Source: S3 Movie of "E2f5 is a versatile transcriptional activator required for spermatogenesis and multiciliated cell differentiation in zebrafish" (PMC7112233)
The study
The authors make zebrafish e2f5 and e2f4 mutants and examine sperm formation and the cells lining the pronephric duct (embryonic kidney tubule), where multiciliated cells are intermingled with ion-transporting principal cells.

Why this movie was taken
It is part of the work on which duct cells carry cilia in normal embryos. It shows the proximal straight tubule (PST) region of the pronephric duct in a living wild-type embryo, 24 hours post-fertilization, carrying Tg(β-actin:Arl13b-GFP). Arl13b-GFP labels cilia, shown here as white on black; cell bodies and nuclei are not marked, so cell type cannot be read from the image. Single panel, spinning disk confocal, 60X objective, anaesthetised embryo under a cover glass. Exposure was 25 ms and stated playback 10 frames per second; the exact interval between frames is not given, and no clock is printed. 199 frames. Scale bar 5 µm.

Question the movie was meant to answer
Do the labelled cilia in this stretch of duct move or stay still, and do they all behave alike?

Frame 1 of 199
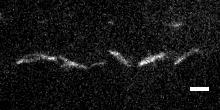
The pronephric duct is a narrow epithelial tube whose cells project cilia into the lumen. In the zebrafish pronephros, multiciliated cells, whose differentiation program involves E2f4/E2f5-family factors, are known to bear tufts of motile cilia, while the principal cells between them typically carry one cilium each. Dynein-driven bending of the axonemes propels luminal fluid along the tube; at 24 hours this machinery is being established, before glomerular filtration begins at around two days. Arl13b, a small GTPase of the ciliary membrane, carries GFP along the whole ciliary shaft, so the movie can test which cilia bend, and whether they do so alike, but cannot assign them to a cell type.

Here the duct already holds a row of elongated cilia, strung end to end along what is probably the lumen, most about 6–10 µm long. Several are broad and uneven, more than a micron across, and the leftmost seems to split into two strands; these are probably bundles, though a single cilium sweeping during the 25 ms exposure could also look broad. Between them lies a thin, faint process about 4 µm long, perhaps a solitary cilium or one partly out of focus. The cilia tilt in different directions, which could reflect different beat phases or fixed postures; one frame cannot show whether any is moving.

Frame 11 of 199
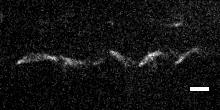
Several cilia are beating: each of these bends along its shaft while one end stays anchored, which fits dynein-driven sliding of axonemal microtubules rather than drift of the embryo. The brightest cilium, second from the right, shows this best. Its lower left end stays put while the shaft goes from straight to splayed, bowed, split into two offset pieces, straight again, forked, and finally arched the opposite way. Its narrow profile at frame 8 suggests that much of its earlier breadth was motion during exposure, weakening the bundle reading for this one, though two overlapping cilia could also explain the offset pieces. A short spur above its midshaft at frames 4–5 also hints at a second cilium.

Its left neighbour pivots from an upper left anchor and fans out at its free end. These two probably root in opposite walls, yet both point rightward, as would suit driving fluid one way along the lumen. The thin process tilts by a few tenths of a micron, but the rightmost cilium keeps its line almost unchanged, so the cilia do not all behave alike. A short signal outside the row stays in place, possibly an immotile cilium. Without the frame interval, beat frequency remains unknown.

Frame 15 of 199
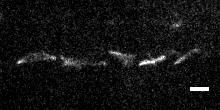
The motile cilia keep cycling through bends around fixed bases, and they are not at the same point in the beat. The brightest cilium starts arched, opens into a loop at frame 12, then narrows and swings down until it lies nearly along the tube by frame 15. The loop could be one axoneme lingering at both extremes of its sweep within 25 ms, or two cilia from nearby bases separating; the later narrow, brighter shaft would then be a slow turning point or two cilia overlapping.

Its left neighbour swings the opposite way, from steep toward the tube axis, its base sharp while its distal part blurs, as expected where bending carries the tip farthest. The leftmost cilium stays arched with a hazy midshaft, and the rightmost barely changes angle. Among the beating cilia these differences may reflect phase, beat plane or frame sampling, but the rightmost one's steadiness looks like a real difference in behaviour. The short signal outside the row keeps its place, and its changes in outline are no larger than image noise, so it still looks immotile.

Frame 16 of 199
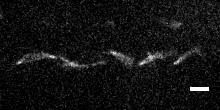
The brightest cilium leaves its narrow posture and swings away from the tube axis, pivoting on the same lower left base. Its base stays compact while its outer half spreads into a dim haze, as expected if the distal axoneme is sweeping quickly during the exposure. This favours reading frame 15 as a slow turning point, although bending out of the focal plane would also dim the tip, and two overlapping cilia separating remains possible.

Farther left, the opposite happens: the hazy cilium beside the leftmost one sharpens into a shallow curve, so it has probably slowed or come into focus. It now runs almost continuously into the thin process, which may be its distal part rather than a solitary cilium. The smooth wave it forms with the leftmost arch spans about 24 µm, more likely several cilia end to end than one. The rightmost keeps its angle, and the short signal outside the row keeps its place, so neither takes part in this movement.

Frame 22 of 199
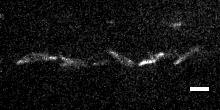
The brightest cilium reverses its bend while staying rooted at the same base, which fits dynein activity switching between opposite sides of the axoneme. After another open loop at frame 17, it kinks, arches one way at frame 20, then curves the other way by frame 21. By frame 22 it is a sharp S, so two bends of opposite sense coexist along its length, as expected if bends travel toward the tip. Overlapping cilia could still mimic this.

The rightmost cilium stays almost straight through the same frames. Its outer part shifts by only about 0.1 µm, several times less than the brightest cilium's, so it may be rocked by its surroundings rather than beating. The leftmost arch blurs mostly in the middle while both ends stay fairly sharp, perhaps because two cilia overlap or the tip is a relatively still point. The thin process keeps its place as its neighbour splays, which favours a separate cilium.

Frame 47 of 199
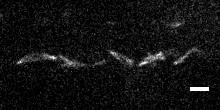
The beating cilia keep going from fixed bases over these 25 frames, with no sign of drift or fatigue, so this is sustained motility rather than a brief twitch. The brightest cilium goes from its S shape to a narrow shaft with a splayed tip at frame 26, then opens and forks at frames 30–39. A short upper branch recurs at the same point through frame 43 while the main shaft changes posture, so it is probably part of a second cilium that holds its place rather than a repeated end-of-stroke position.

Its left neighbour fans out, breaks into two offset segments at frame 30, curves, then straightens by frame 47; the offset probably records bending during the exposure. The rightmost cilium stays near its resting line, shifting its outer part by only about 0.1 µm. The thin process tilts upward at its right end at frames 39 and 47, a small excursion that could be weak motility or passive rocking.

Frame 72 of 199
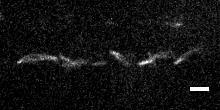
Beating continues from the same bases, and the brightest group now looks more like at least two cilia than one. Its main shaft rises steeply at frame 51, blurs into a broad fan, breaks into two offset pieces at frame 64, then lies narrow and nearly straight at frame 68. A small spur juts above midshaft at frames 68 and 72, even while the rest of the shaft is sharp, and at 68 another shows below it, roughly in line. One axoneme smeared within 25 ms would not readily produce that; a second, fainter cilium crossing the first and staying put while it beats is likelier.

By frame 72 the main cilium and its left neighbour keep bright basal segments but have dim outer halves, because distal axonemes sweep farther or leave the focal plane. The rightmost cilium is also dimmer distally but barely moves sideways, so focus is the likelier reason there. The thin process shows almost no movement here. The leftmost arch flattens between steady ends. The short signal outside the row stays put and gives no sign of beating.

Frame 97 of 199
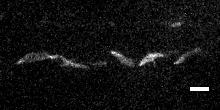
The beating cilia keep their bases unchanged, and the brightest group again behaves like overlapping cilia. Its main shaft rises from a low posture to steep and nearly straight at frame 80, while a dimmer strand diverges beneath its outer half. It then fans out, drops, and ends arched toward the tube axis. A sharp shaft beside a separate strand supports a second cilium, though the later fan could be motion within one exposure.

Its left neighbour flattens toward the tube axis at frame 80, steepens, then at frame 93 shows a bright base with a detached, hazy outer part, probably bent quickly or out of focus. The rightmost cilium holds its line, its dim outer half shifting by only about 0.1 µm.

The leftmost arch opens midway into two faint edges that meet at both ends by frame 97. One axoneme caught at both extremes of its sweep would do this, but so would two cilia overlapping from opposite ends, so which end is its base remains uncertain.

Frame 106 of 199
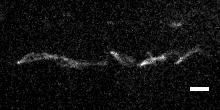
The motile cilia continue to beat from fixed bases, and the brightest group changes posture fast enough that consecutive frames catch different parts of the stroke. It goes from a straight shaft at frame 99 to an arch at 100, then lies low with a faded outer half at 101, so the frame sampling is probably too coarse to follow one beat. It splits into two sharp, offset pieces at 105 and is nearly straight again at 106.

The midshaft spur reappears at almost the same point at 99 and 106, and the upper piece at 105 begins beside it. This favours a second, stationary cilium there, perhaps rooted in the opposite wall, though one axoneme caught at both stroke extremes could still explain the split.

The left neighbour keeps a bright base while its outer part opens into two faint edges. The leftmost arch keeps a compact left end as its right end blends into the next cilium, which weakly suggests its base is on the left. The rightmost stays nearly still beside all this movement.

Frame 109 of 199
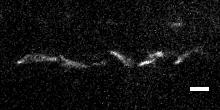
The motile cilia keep beating, and the brightest group repeats a recognisable order of postures. It goes from nearly straight with a midshaft spur to an arch at frame 107, as it did at frames 99–100. The outer end then turns up at 108, and by 109 the group is split into two offset pieces, much as at 105. The recurrence fits a periodic dynein-driven bending cycle, but without the frame interval I cannot turn it into a frequency, and sparse sampling could mimic the order. At 109 the upper piece overlaps the end of the basal shaft, which fits a second cilium, though a sharp bend during the exposure remains possible.

Its left neighbour narrows from a two-edged sweep into a better-defined shaft, probably slowing near a turning point. The leftmost arch separates from the next cilium at 107–109, supporting distinct cilia rather than one continuous wave. The rightmost holds its position throughout, its outer half simply fainter than its base.

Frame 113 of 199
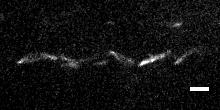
The brightest group pulls its two offset pieces back into one continuous shaft while the other motile cilia keep beating. It is arched at frame 110, then stays nearly straight from 111 to 113. At frame 106 the straight posture followed the split directly, so the order I called recognisable is less regular than I suggested. Three similar postures could mean slower bending, or sampling close to the beat period, so this is not evidence of a pause. The midshaft spur is in its usual place at 112 and fainter at 113, again favouring a second cilium that stays put.

Its left neighbour meanwhile bends its dimming outer half toward the tube axis, so adjacent cilia are not moving in lockstep. Beside the leftmost arch, the next cilium opens into two strands by 113, one reaching faintly above the thin process, which supports that process being a separate cilium. The rightmost cilium and the short signal outside the row stay in place, in contrast to their beating neighbours.

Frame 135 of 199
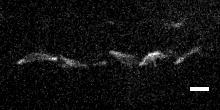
The motile cilia keep beating from the same bases, and the brightest group again behaves like more than one cilium. From frame 117 to 128 its lower edge stays sharp and close to the tube axis beneath a hazy upper fringe. By 131 it is a straighter shaft, and at 135 it arches steeply while a short branch hangs below midshaft, on the opposite side from the usual spur. The branch and the spur lie on one line across the shaft, so they are probably two ends of a single faint, stationary cilium about 4–5 µm long: its upper end shows when the main shaft lies low, its lower end when the shaft rises. Such a cilium could be rooted in either wall.

Its left neighbour alternates between a compact shaft at 117 and a broad sweep by 135. The rightmost cilium stays close to one line; a hook at its tip at 131 is faint and brief. The leftmost arch flutters mainly between steady ends. The thin process sometimes joins its neighbour's faint end, so its separate identity remains uncertain.

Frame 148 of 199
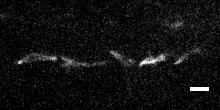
The motile cilia keep beating from unchanged bases, and the brightest group's sweep is widest beyond its base, as expected when dynein-driven bends displace the distal axoneme most. It shows a sharp basal shaft with an offset, hazy outer piece at frame 137, opens into a loop at 139, spreads mainly in its outer half at 141, and blurs broadly at 146 before narrowing by 148. Midshaft spurs stand out below it at 144 and above it at 148, at the places they held before, which suits a fixed cilium crossing behind or in front of the moving shaft.

Its left neighbour is also compact at 137 and 144 and broad at 146, but the two do not share a rhythm. Over the recording so far the neighbour tends to return to a similar posture about every six to seven frames, and the brightest group shows no such repeat, so neighbouring cilia are not coupled. The rightmost cilium stays nearly still, moving only a tenth or two of a micron. The thin process levels and nearly joins its neighbour, leaving its separate identity unresolved.

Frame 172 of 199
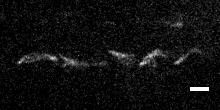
The motile cilia are still beating from unchanged bases, and the brightest group returns to a posture seen earlier, as a repeating dynein-driven bending cycle would produce. It stays fairly straight through frame 152, is arched at 159 and straighter again at 160, lies low with a hazy upper fringe at 164, spreads distally at 168, then arches at 172. The short branch that hangs below midshaft at 172 is where it was at 135, uncovered again as the shaft rises, so it is best read as the lower end of the stationary cilium crossing the group.

Its left neighbour splits into two strands from one base at 156, narrows at 168, then flattens toward the tube axis at 172 while the brightest group arches. The rightmost cilium keeps nearly the same line throughout. A gap beside the thin process at 152 weakly favours a separate cilium. Outside the row, the short signal keeps its place, and a fainter one may be another cilium, mostly out of focus; neither visibly moves.

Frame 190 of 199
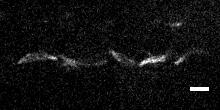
The motile cilia keep beating from the same bases, and the left neighbour of the brightest group now shows its own bend reversal. It is humped at frame 178, runs nearly straight but broad at 187, then sags the opposite way with two faint edges at 190, as expected if dynein activity alternates across the axoneme. The brightest group meanwhile unrolls from its arch and is low and fairly straight at 178. Its outer half forms a hazy fringe at 181, tightens into a bright shaft at 184, and separates slightly again by 190. Spurs show below midshaft at 187 and above it at 190, in their fixed places, so the crossing cilium stays still while the main shaft beats. The narrow range of postures among these frames may come from sampling rather than slower beating.

The rightmost cilium keeps its line with only slight shifts, its outer half fainter than its base. The thin process is separated from its neighbour at 184–187 but nearly continuous at 190, so its identity stays open. The short signal outside the row does not move.

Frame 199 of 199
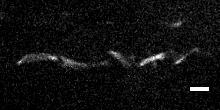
The motile cilia are still beating from unchanged bases in the last frames, and the brightest group's spurs are clearly parts of one faint cilium crossing it. At frame 191 spurs appear above and below midshaft together, in line, and at 193 the upper one stands out along the same slant. They have kept these places while the main shaft swept past, so this cilium is not visibly beating; it is probably rooted in one wall and reaches across the lumen. The main shaft is compact at 195, spreads distally at 196, splits at 198 and is straight again by 199, while its left neighbour fans out, then narrows.

The leftmost arch shows two offset segments at 191, from overlapping cilia or one bending during the exposure. The rightmost stays almost in line.

So this stretch holds vigorously beating cilia beside others that hardly move: the rightmost, the crossing cilium and the short signal outside the row. The thin process tilted slightly early on and has since been nearly still. None can be assigned to multiciliated or principal cells.

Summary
The pronephric tubule builds motile cilia that, from other work, bend by dynein-driven microtubule sliding and beat toward the cloaca (PMC3771994). Arl13b-GFP marks their shafts. In this stretch elongated cilia lie end to end, probably along the lumen, and they fall into two behaviours. The brightest cilium, its left neighbour, the leftmost arch and the cilium next to the arch bend repeatedly around fixed bases from first frame to last, with no lasting arrest and almost no drift of the embryo. The brightest changes most: it forms an S at frame 22, is split at 105 and 109, arches at 135 and 172, and is straight at 199. Its left neighbour reverses its bend between frames 178 and 190. The rightmost cilium, by contrast, keeps one line: its outer part shifts by only about 0.1 µm, against roughly 0.5 µm for the two strongest beaters. A faint cilium about 4–5 µm long crosses the brightest one at midshaft and stays fixed while it sweeps past; its two ends are the recurring spurs (frames 68, 106, 135, 191). The left neighbour has an apparent rhythm of six to seven frames through most of the movie, which the others do not share. Without the frame interval, no true frequency can be given, and sampling may be too coarse to follow single beats.

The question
The movie answers it: some cilia move and some do not, so they do not behave alike. The beating set is the brightest cilium (frames 11–22, 99–109, 135), its left neighbour (30, 106, 178–190), the leftmost arch and the cilium next to it (97, 113). The nearly still set is the rightmost cilium, the crossing cilium and the short signal outside the row, whose fluctuations are no larger than image noise. The thin process tilts slightly in the first 22 frames and is nearly still later. The rightmost one's slight tilts could be passive rocking, and motion along the line of sight cannot be excluded. Differences in phase and sweep among the beaters may partly reflect beat plane and focus. Cell type cannot be assigned.

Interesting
1. Still cilia lie next to, and even across, beating ones. They could be single cilia of principal cells, motile cilia not yet activated, or cilia held against a wall. In the zebrafish left-right organizer, some cilia stay immotile although the cells have dynein arms (PMC5608511), whereas 9+2 axonemes suggested that both cilium types of the distal duct are motile (PMC1781496). Confidence is high for the contrast, low for its cause. Film with membrane and multiciliated-cell markers, count basal bodies, then stain the same cilia for axonemal dynein, and repeat at later ages.

2. The brightest cilium and its left neighbour seem to root in opposite walls, about 3 µm apart across the tube, yet their free ends point the same way along the duct. This could reflect shared planar polarity or alignment by flow. Confidence is moderate for the geometry, low for the cause. Label basal bodies and membranes, then compare planar polarity mutants and flow-blocked embryos.

3. Neighbouring beaters do not share a rhythm, so coupling through the fluid appears weak at this age; multiciliated tufts in the duct are reported fully formed only by 36 hours (PMC1781496). Confidence is high that the apparent rhythms differ, low that this marks immaturity. Image faster than the beat with a recorded clock at 24 hours and later, and test whether neighbouring cilia come to share a frequency and phase.

